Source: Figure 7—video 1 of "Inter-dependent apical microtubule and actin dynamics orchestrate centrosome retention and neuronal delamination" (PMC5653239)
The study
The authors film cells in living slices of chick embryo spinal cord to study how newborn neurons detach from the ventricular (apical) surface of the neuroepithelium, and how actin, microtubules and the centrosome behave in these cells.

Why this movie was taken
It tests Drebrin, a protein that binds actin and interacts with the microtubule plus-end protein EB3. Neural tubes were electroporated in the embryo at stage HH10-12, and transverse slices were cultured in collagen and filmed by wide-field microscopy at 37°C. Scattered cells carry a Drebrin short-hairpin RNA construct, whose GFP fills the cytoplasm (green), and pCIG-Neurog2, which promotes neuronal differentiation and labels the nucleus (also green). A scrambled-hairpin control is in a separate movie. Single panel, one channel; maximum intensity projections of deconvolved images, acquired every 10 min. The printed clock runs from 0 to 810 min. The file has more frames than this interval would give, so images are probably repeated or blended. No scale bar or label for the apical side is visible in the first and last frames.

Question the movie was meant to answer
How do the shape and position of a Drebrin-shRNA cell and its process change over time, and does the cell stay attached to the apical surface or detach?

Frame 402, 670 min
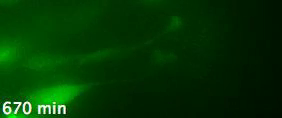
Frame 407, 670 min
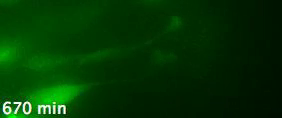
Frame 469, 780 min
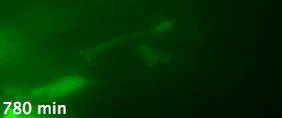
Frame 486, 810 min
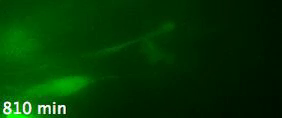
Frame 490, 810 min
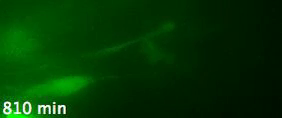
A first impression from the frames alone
The bulge at 740 min may be the retraction bulb of a second process, a detachment the notes did not count. Seen: a thickening lies mid-process at 700 min and nearer the endfoot at 720 min. At 740 min it is a compact bulge with a basal tail, and only a gap or very thin link joins it to the endfoot. By 770 min the bulge is gone, irregular thickening lies further basally and the endfoot is elongated. By 780 min the strand's visible basal end looks hooked or forked. The notes favour cytoplasm pooling in one intact tether. Inference: two processes could be running side by side, one cut at about 730-740 min and withdrawing while the other stays attached, so the strand only appears to heal. A third reading is that one process nearly severs and then recovers. The second-process reading would mean that a hairpin cell can detach.

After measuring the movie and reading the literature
Passing bulge in an attached cell process
In one Drebrin-shRNA-expressing cell of a chick spinal cord slice, a bright bulge sat about 11 µm short of the end of the cell's thin process for three images and then spread out, and although a cut second process is not excluded, a shift of cell contents within one attached process fits better.

The tests that would decide this could not be run: there is no z-stack, membrane label or faster sampling, and my substitute test for continuity failed its control at 750-760 min. What follows rests on one event in one cell.

The process belongs to the cell the authors feature as retained after Drebrin knockdown; their figure boxes the upper endfoot. The first reader called it a neighbour and saw the bulge in one still. The file holds one real image per six frames, and on that clock the bulge is present in three: 740, 750 and 760 min. It is unsaturated and stable within each block.

A thickening lies about 80 px behind the endfoot at 700 min and 16-28 px behind it at 720, and the endfoot is elongated at 730. At 740 a compact bulge stands about 11 µm behind the endfoot and stays there for 20 min. At 770 it has spread and a strand reaches the endfoot again. One bolus moving in and out would explain this, but a second thickening at 710 makes that an assumption.

As the bulge forms, the endfoot and adjoining segment dim. Yet the budget is weak: the strand total swings by up to 3.6k between images, as much as the bulge, and at 770 half of its signal is not recovered.

At 740 a thin link is visible. At 750 and 760 the faintest point exceeds most shifted null corridors, but separated bodies in the EGFP control score alike. The strand was as faint at 660 min and was attached later, so a dark stretch is poor evidence for a cut too.

A severed second process remains possible (0.17). One of five other movies shows a strand receding while labelled structure stays. Against it here: the bulge parks, no steady retreat follows, no clear parallel strand and no extra particle are resolved. Overlap with the lower endfoot's arm is another rival.

The full sequence repeats in none of five other movies. One, the scrambled control, has a bulge behind an attached endfoot, but with a strong link. It shows that a bulge can occur without the Drebrin hairpin; it does not test the cause.

The authors neither show nor mention the event in the passages read, and already report that 4 of 27 hairpin cells delaminated, so one more would not change their conclusion. Seen: a passing bulge in a retained process. Inferred, at about 0.60: contents shifting within one attached process. Untested: continuity, cause and any link to Drebrin.

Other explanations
1. Second overlapping process cut at about 730-740 and withdrawing (the first reader's inference), about 0.17. For: Fig 5 video 1 shows such a geometry (1 of 5 movies); a gap at 750-760 is possible; signal lies further basally at 770-780. Against: no two clear parallel strands at 690-730; of 64 column profiles at 660-810, 1 had two peaks (700 min, the extra one weak, prominence 2.1) and 8 had none, at a resolution that could miss a close pair; no extra apical particle resolved at 740-760, though it could overlap the endfoot; bulge parked for 20 min; no steady retreat later.
2. One process nearly severs, then refills, about 0.13. It differs from the main reading only in degree and needs a membrane label.
3. Another labelled body or the neighbour's arm overlapping in projection, about 0.10. For: the lower endfoot brightens to 3321 at 730 and sends an arm toward the strand at 760-810. Against: the bulge lies on the strand with a tapered basal tail.
4. Codec, blended frame or saturation as the cause: rejected. Faint vertical haze above the bulge at 740 and 760 means focus may alter its apparent size; focus was not measured.

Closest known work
Nearest, opened: PMC5653239 (source). Same cell and assay; reports that the process of this hairpin cell is retained, and describes abscission with constriction, a shed particle and a withdrawing process. Left as new: only that this retained process carried a transient bulge for 20 min; one event.
PMC8995095 (opened, passages): chick spinal cord endfeet have dynamic lateral protrusions; relevant to the lower endfoot's arm, not to a bulge along the process.
PMC7252506 (opened, passages): apical process withdrawal after abscission; here no withdrawal is shown.
PMC7892903 (opened, passages; review): apical retraction and constriction; no travelling swelling in the passages.
PMC4754753 (abstract only): Golgi compression and extension within the apical process of mouse radial glia; no GFP bulge.
PMC11706780 (abstract only): axonal pearling at about 200 nm scale.
PMC4066580 (Das and Storey 2014): not in the open collection, not read.

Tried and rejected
Kymograph value of -2 at 740 as a true gap: rejected, the traced path missed a sagging link. Bottleneck score as proof of continuity: rejected at 750-760 after the EGFP control. Signal budget as proof of one process: rejected, scatter of 3.6k equals the bulge and 1.41k is unrecovered at 770. Transverse peaks as a test for two strands: inconclusive. Scrambled bulge as a repeat: only partial, no gap. Blended frame, codec, saturation: rejected. Literature searches gave no direct match. My first draft gave scatter as 3.8k; the correct figure is 3.6k.

